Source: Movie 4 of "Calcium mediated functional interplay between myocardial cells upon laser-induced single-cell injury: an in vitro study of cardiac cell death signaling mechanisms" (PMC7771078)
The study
The authors culture heart cells from embryonic rats (18–19 days), kill single cells with a pulsed 355 nm UV laser, and image intracellular calcium in the surrounding cardiomyocytes and non-myocytes.

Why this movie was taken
It is a close-up of a small cluster of contracting cardiomyocytes (the paper chose clusters of three to four) from a myocyte-enriched culture, filmed at high temporal resolution while one cell is ablated. Cells are loaded with the calcium indicator Fluo-4 AM (green, brighter when calcium rises). Single-panel confocal fluorescence; no drug or genetic treatment. According to the caption, a red circle marks the ablated region; it is not visible in the first or last frame. The printed clock is set to 0 at ablation and runs from -31 s to 41 s over 300 frames, about 0.24 s apart on average. Scale bar 20 µm.

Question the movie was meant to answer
Does calcium change in the cells of the cluster after one is ablated, and if so where, when and in what pattern?

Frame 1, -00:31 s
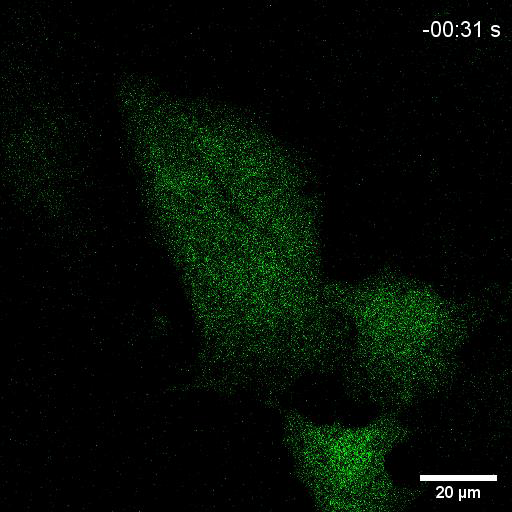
The cluster is a small island of cardiomyocytes from embryonic rat heart. In such cells, an action potential opens L-type calcium channels, and the entering calcium triggers further release from the sarcoplasmic reticulum through ryanodine receptors. Calcium then binds troponin and the cell contracts, before SERCA pumps and sodium-calcium exchange clear it. Gap junctions normally pass the depolarisation between neighbours, so a coupled cluster fires almost together. Fluo-4 should report each beat as a brief, cell-wide brightening.

Killing one cell tests what its neighbours do when a partner bursts. They could take up calcium through damaged membrane or open junctions, respond to released ATP, change their beating, or seal themselves off.

Thirty-one seconds before ablation, the cells look intact and probably sit at low, between-beat calcium: Fluo-4 is dim and spread through the cytoplasm, with no wave front or local hot spot. A large elongated body about 90 µm long, perhaps more than one cell given a faint internal seam, adjoins a rounder cell at its lower flank. A third cell lies below them across a cell-free gap, and a much fainter one lies apart. The third is brightest, but dye loading or thickness could explain that as well as higher calcium. One frame cannot show beating or coupling.

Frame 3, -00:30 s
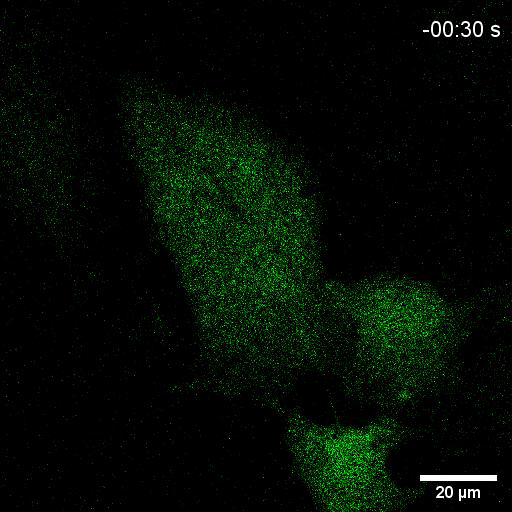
The cells remain in what looks like a quiet interval between beats. Across roughly half a second, Fluo-4 shows no cell-wide rise and no travelling front in the elongated body, its rounder neighbour or the brighter third cell, and their outlines do not visibly shorten. Calcium transients in cultured embryonic and neonatal rat cardiomyocytes typically last several hundred milliseconds, so sampling about every quarter second should catch at least part of a full-sized beat. Probably none occurred here, which fits slow or intermittent spontaneous firing but still says nothing about coupling.

The third cell stays brightest throughout, making it less likely that it was caught mid-transient. A steady difference in dye loading, thickness or resting calcium is more plausible. The faint seam within the elongated body also persists, so it is probably a real structure, perhaps a cell border.

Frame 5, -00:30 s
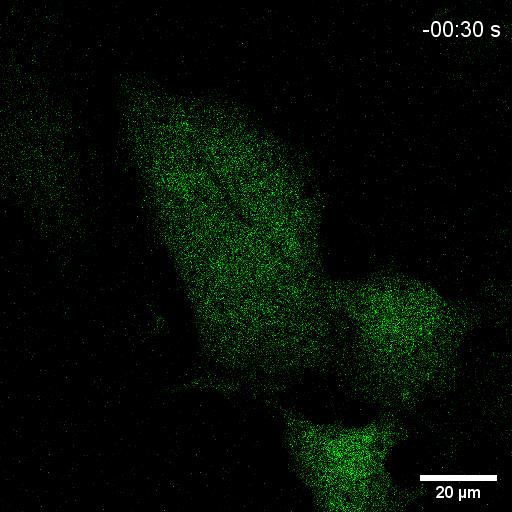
The cluster still shows no calcium transient over this half second. Fluo-4 stays low and diffuse in the elongated body and its rounder neighbour, and the cell below remains steadily brighter, so the quiet interval continues without any sign of a shared beat.

The seam inside the elongated body now stands out as a thin, dark, oblique cleft. Taken over the frames so far it is continuous for about 35 µm, from the upper margin into the body, and a fainter segment carries on along the same line toward the rounder cell. That length and course favour a border between two closely joined cells over a fold or dye-excluding structure in one. A fine strand in the gap above the third cell and a small bright spot at the rounder cell's lower edge look weaker in this frame, but the cells' positions hold, so with so few photons per frame this is noise rather than contraction.

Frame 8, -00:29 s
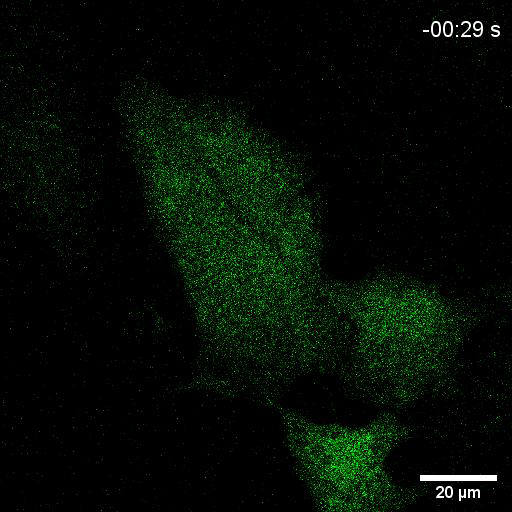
The cells stay at steady, low calcium for another roughly three-quarters of a second. Fluo-4 neither rises across the elongated body or its rounder neighbour nor spreads between them, and the cell below keeps its higher, constant signal. The cell margins also hold their positions, so nothing suggests the myofilaments are shortening.

With the earlier intervals, the cluster has now gone about two seconds without a visible transient. If these cells are beating, they are probably firing slowly or in bursts separated by pauses, with SERCA and sodium-calcium exchange keeping cytosolic calcium low between beats. Poor indicator response could also hide small transients, so only a clear beat will settle this.

The cleft inside the elongated body looks sharper in some frames than others, but it keeps the same place and course, as a fixed border seen through photon noise would.

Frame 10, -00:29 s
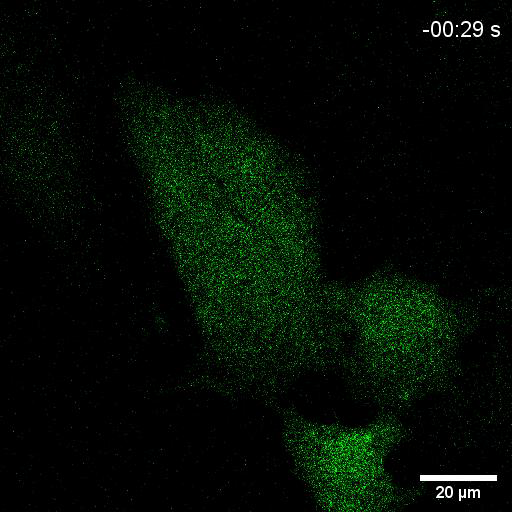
The cluster remains quiet and mechanically still. Fluo-4 does not rise in the elongated body, its rounder neighbour or the brighter cell below, and their margins, the cleft and the small flank notch hold position to within about 0.2 µm. The notch and cleft seem to fade or break up from frame to frame, but only because each frame collects few photons, so this is no sign of contraction.

The flank notch is a persistent dark spot just inside the elongated body's margin, probably a vacuole or a fold that excludes dye. A bright strand or spot that comes and goes at this signal level carries no information about beating.

About two seconds into the recording, the cells have therefore neither fired a detectable calcium transient nor shortened. They may still be excitable, with long pauses between beats, and that would show as a simultaneous Fluo-4 rise in the joined cells.

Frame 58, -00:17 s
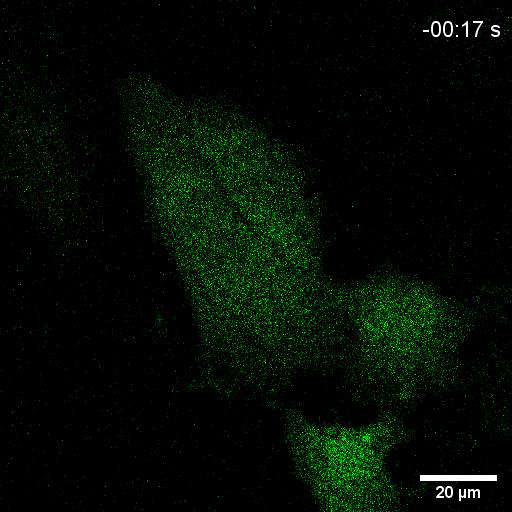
The cluster has now rested for about fourteen seconds. No clear calcium transient has crossed any cell since recording began, and margins, cleft and flank notch stay within about 0.2 µm of where they started, so there is neither a beat nor a pull from a contracting cell nearby. If these myocytes are spontaneously active, their interval is longer than this pause, or they fire in bursts.

Fluo-4 falls by about 5% in the elongated body and the rounder cell and hardly at all in the lower cell. A slow, one-way dimming of this size is probably bleaching or dye loss rather than calcium being pumped down, and it argues against calcium building up before the laser. The cleft runs through the elongated body on the same line as before, which fits a lasting border between two joined cells. Their cytoplasm is equally dim on both sides, so the two share the same resting state.

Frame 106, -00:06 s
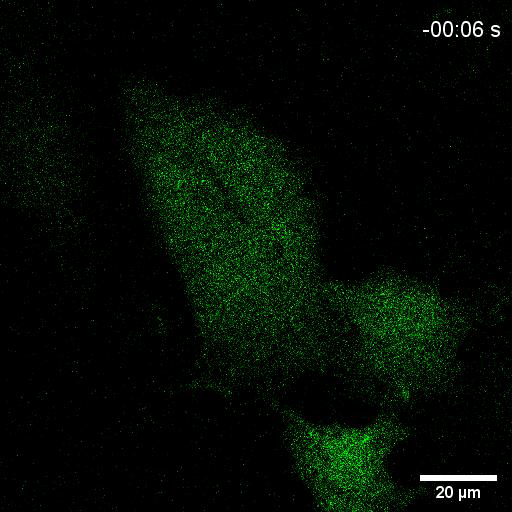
The joined cells fire together once, about nine seconds before ablation. Fluo-4 rises by about 20–40% in both sides of the elongated body, in the rounder cell and in the lower cell within a single quarter-second frame, and is largely back within half a second, slightly later in the lower cell. Such speed and unison fit an action potential shared through electrical contacts, with calcium entry and sarcoplasmic reticulum release cleared by SERCA and sodium-calcium exchange. A smaller, less certain shared rise came about seven seconds earlier, so the cluster probably beats slowly.

The lower cell joins in despite the gap, so it is probably coupled through the thin strand crossing it or out of view. The faint, detached cell does not respond, so it is not part of this electrical unit, and its steadiness rules out a change in illumination. No shortening is detectable during the beat, so any contraction is weak.

By six seconds before ablation, calcium is low again. A bright patch near the cleft is a zone of cytoplasm that is always brighter, rather than a local release event.

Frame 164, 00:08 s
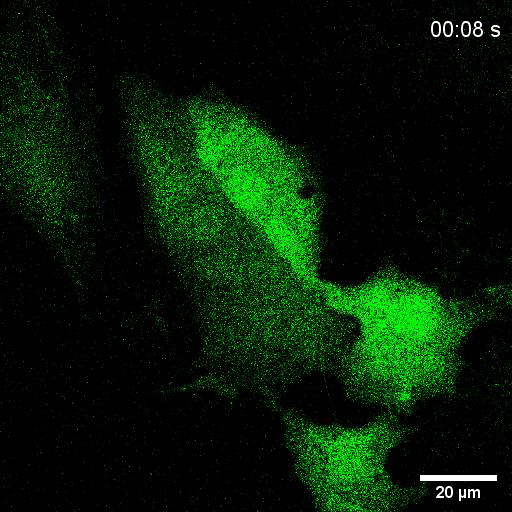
Ablation kills the broader, now paler half of the elongated body, and calcium spreads from it through the cluster. The joined cells fired one more shared transient about a second before the laser. The pulse lit a spot about 12 µm wide in that cell. Within half a second the rounder and lower cells jumped by over half together, before any wave could reach them, as expected if injury depolarised the coupled cells. A front then crossed the ablated cell at roughly 40 µm/s, filling it within about a second.

The oblique seam is the border to its elongated partner, whose calcium then rose about fourfold from the neck end upward by about 1.5 s. In the rounder cell a second, larger rise spread away from the neck between 1.5 and 2.3 s, to over three times baseline. Calcium or IP3 through gap junctions fits this order. The uncoupled, detached cell rose nearly fivefold from about 1.4 s, suggesting released ATP, though contact out of view is possible.

By 8 s the partner and rounder cell stay high, the lower cell is creeping up, and the ablated cell has lost half its peak signal, probably through dye escaping its wound.

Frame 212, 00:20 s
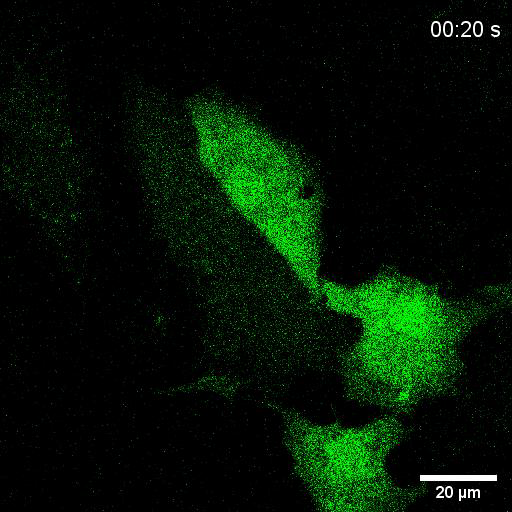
The elongated bright cell is now cycling its calcium rather than simply holding it high. The first dip came about 10 s after ablation, and the dips have repeated every 1.7–2 s and deepened since. Fluo-4 falls through the whole cell within about half a second, climbs back over roughly a second and returns each time to the same peak. This fits repeated sarcoplasmic reticulum release and SERCA reuptake, driven either by action potentials or by calcium overload. The outline hardly changes, so contraction cannot tell them apart. Such cycling needs working stores and pumps, so this neighbour survived its partner's death.

The rounder cell stays at over three times baseline and shows no dips, so the two are not cycling together. A tiny dark gap at their neck supports two separate cells.

The ablated cell has fallen to about 60% of its signal before ablation. Pumping calcium out could return it to baseline but hardly that far below, so it is losing dye through damaged membrane. The detached cell has nearly recovered, as calcium clearance would predict. The lower cell holds steady at about 1.8 times baseline.

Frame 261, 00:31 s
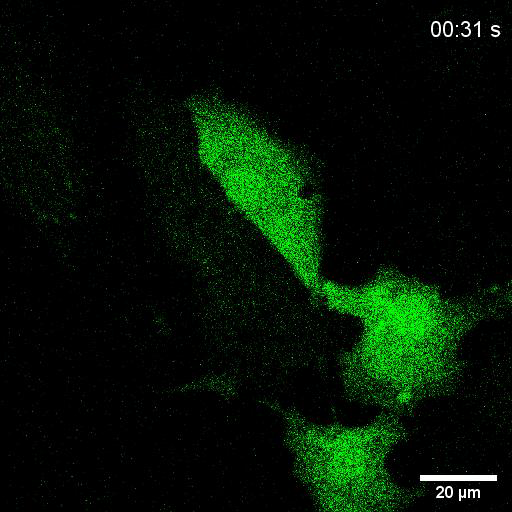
The elongated bright cell is still cycling calcium more than 30 seconds after ablation, but more slowly: the interval has lengthened from under two seconds to about 2.4 s, and each dip goes deeper while the peaks stay the same. Fluo-4 drops through most of the cell within about half a second, then recovers more gradually, so stores and pumps still work, and the deeper dips suggest that clearance is gaining on an earlier overload. As the signal falls, a rounded central area and both ends briefly stay brighter than the zones between. The rounded area, a smooth disc with a darker rim, is probably the nucleus, where Fluo-4 signals are known to decay more slowly than in the cytoplasm [PMC6373492]. The slower ends may reflect continuing local release.

The rounder cell stays high through every dip, so the two remain functionally separate despite their contact. The ablated cell has faded to about a third of its signal before ablation, while the lower cell has barely changed since 20 s. This makes general bleaching a poor explanation and fits continued dye leakage. The detached cell is back at its baseline.

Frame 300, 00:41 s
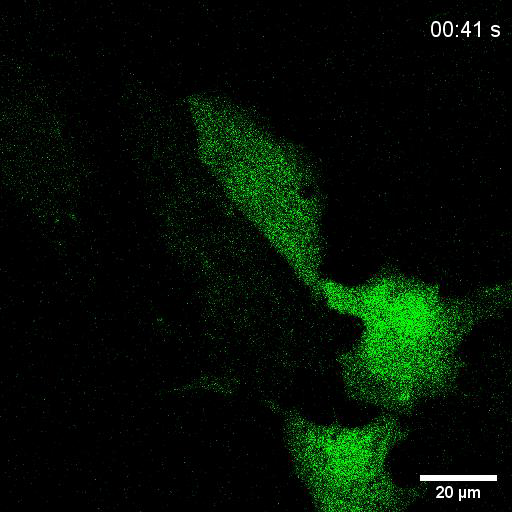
The elongated bright cell keeps cycling its calcium up to the end, 41 s after ablation, now about once every 2.5 s. Fluo-4 creeps up through the cell for about a second, finishes its climb quickly, holds a peak for about half a second and then falls in about half a second to roughly half the peak. A slow rise with a faster fall is unlike an ordinary action-potential-triggered transient, so store-driven oscillation from calcium overload or IP3 signalling seems more likely, though dye saturation could flatten the peaks. Irreversibly injured myocytes in rat heart also show calcium waves that slow with time and do not enter neighbouring cells, but those cells end at high, static calcium [PMC9842683]; here the dips deepen instead, so this cell may be recovering. Its nucleus and cytoplasm rise together, so there is no sign that release starts around the nucleus.

The small dark hole at its edge is unchanged in size since before ablation, so it is no wound. The rounder neighbour stays about threefold above baseline and the lower cell steady, so no shared rhythm has returned. The ablated cell is down to about a quarter of its starting signal, having lost most of its dye.

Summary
Five imaged cells share the field: two elongated partners side by side, a rounder cell joined to one by a narrow neck, a lower cell and a faint detached one. Before ablation the four joined cells sat at low calcium and fired together briefly at about -9 s and -1 s, with a weaker possible beat at about -16 s. Fluo-4 rose by roughly 15–40% in all four within a frame, while the detached cell stayed flat, so the four were probably electrically coupled.

The laser then hit the broader elongated cell. Within half a second the joined cells stepped up together, a front crossed the ablated cell at about 40 µm/s, and calcium rose about fourfold in its elongated partner by 1.5 s and to over threefold in the rounder cell by 2.3 s. The detached cell rose nearly fivefold from about 1.4 s. The lower cell made only the first step, then crept to about 1.9 times baseline by 12 s.

Afterwards the rounder and lower cells stayed high. The elongated partner began cycling at about 10 s, its interval lengthening from 1.7 to about 2.5 s. The detached cell recovered, and the ablated cell dimmed to about a quarter of its starting signal, probably by losing dye.

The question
Answered for this cluster. Calcium changes in every cell after ablation. The order is a near-simultaneous step in the joined cells, then a wave in the ablated cell, then large rises in the elongated partner, the detached cell and the rounder cell. In the partner and the rounder cell the rise starts at the end near the neck and spreads away from it. The later patterns differ: sustained elevation in the rounder and lower cells, repeated cycling in the elongated partner, a decaying rise in the detached cell, and a rise followed by dye loss in the ablated cell. The shared beats disappear.

The messengers are not reported by Fluo-4. The first step suggests depolarisation through gap junctions, the slower rises calcium or IP3 through them, and the detached cell's rise released ATP. These are inferences, and an unseen contact out of view could contribute. Single-cell outcomes in one cluster also do not show how general the pattern is.

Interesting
1. The response has two steps. Coupled cells jump together within half a second, then the rounder cell rises again only after the wave arrives next to it, whereas the lower cell, across a gap, lacks that abrupt second rise. I think the first is electrical and the second a diffusing messenger. Voltage imaging, with gap junction block and apyrase, would test this.

2. The cells beat in unison before ablation and never afterwards: one cycles while its neighbour stays high. Junctions may have closed under high calcium, or the rounder cell's dye may be saturated and hide oscillations. Photobleaching recovery across the neck, with a lower-affinity indicator, would test it.

3. The cycling slows while its dips deepen and its peaks stay level. That could be recovery from overload by a neighbour whose stores and pumps still work, which fits survival better than the high, static end state of irreversibly injured myocytes [PMC9842683]. A longer recording with a membrane-integrity dye, and ryanodine or IP3-receptor block, would settle its fate and mechanism.

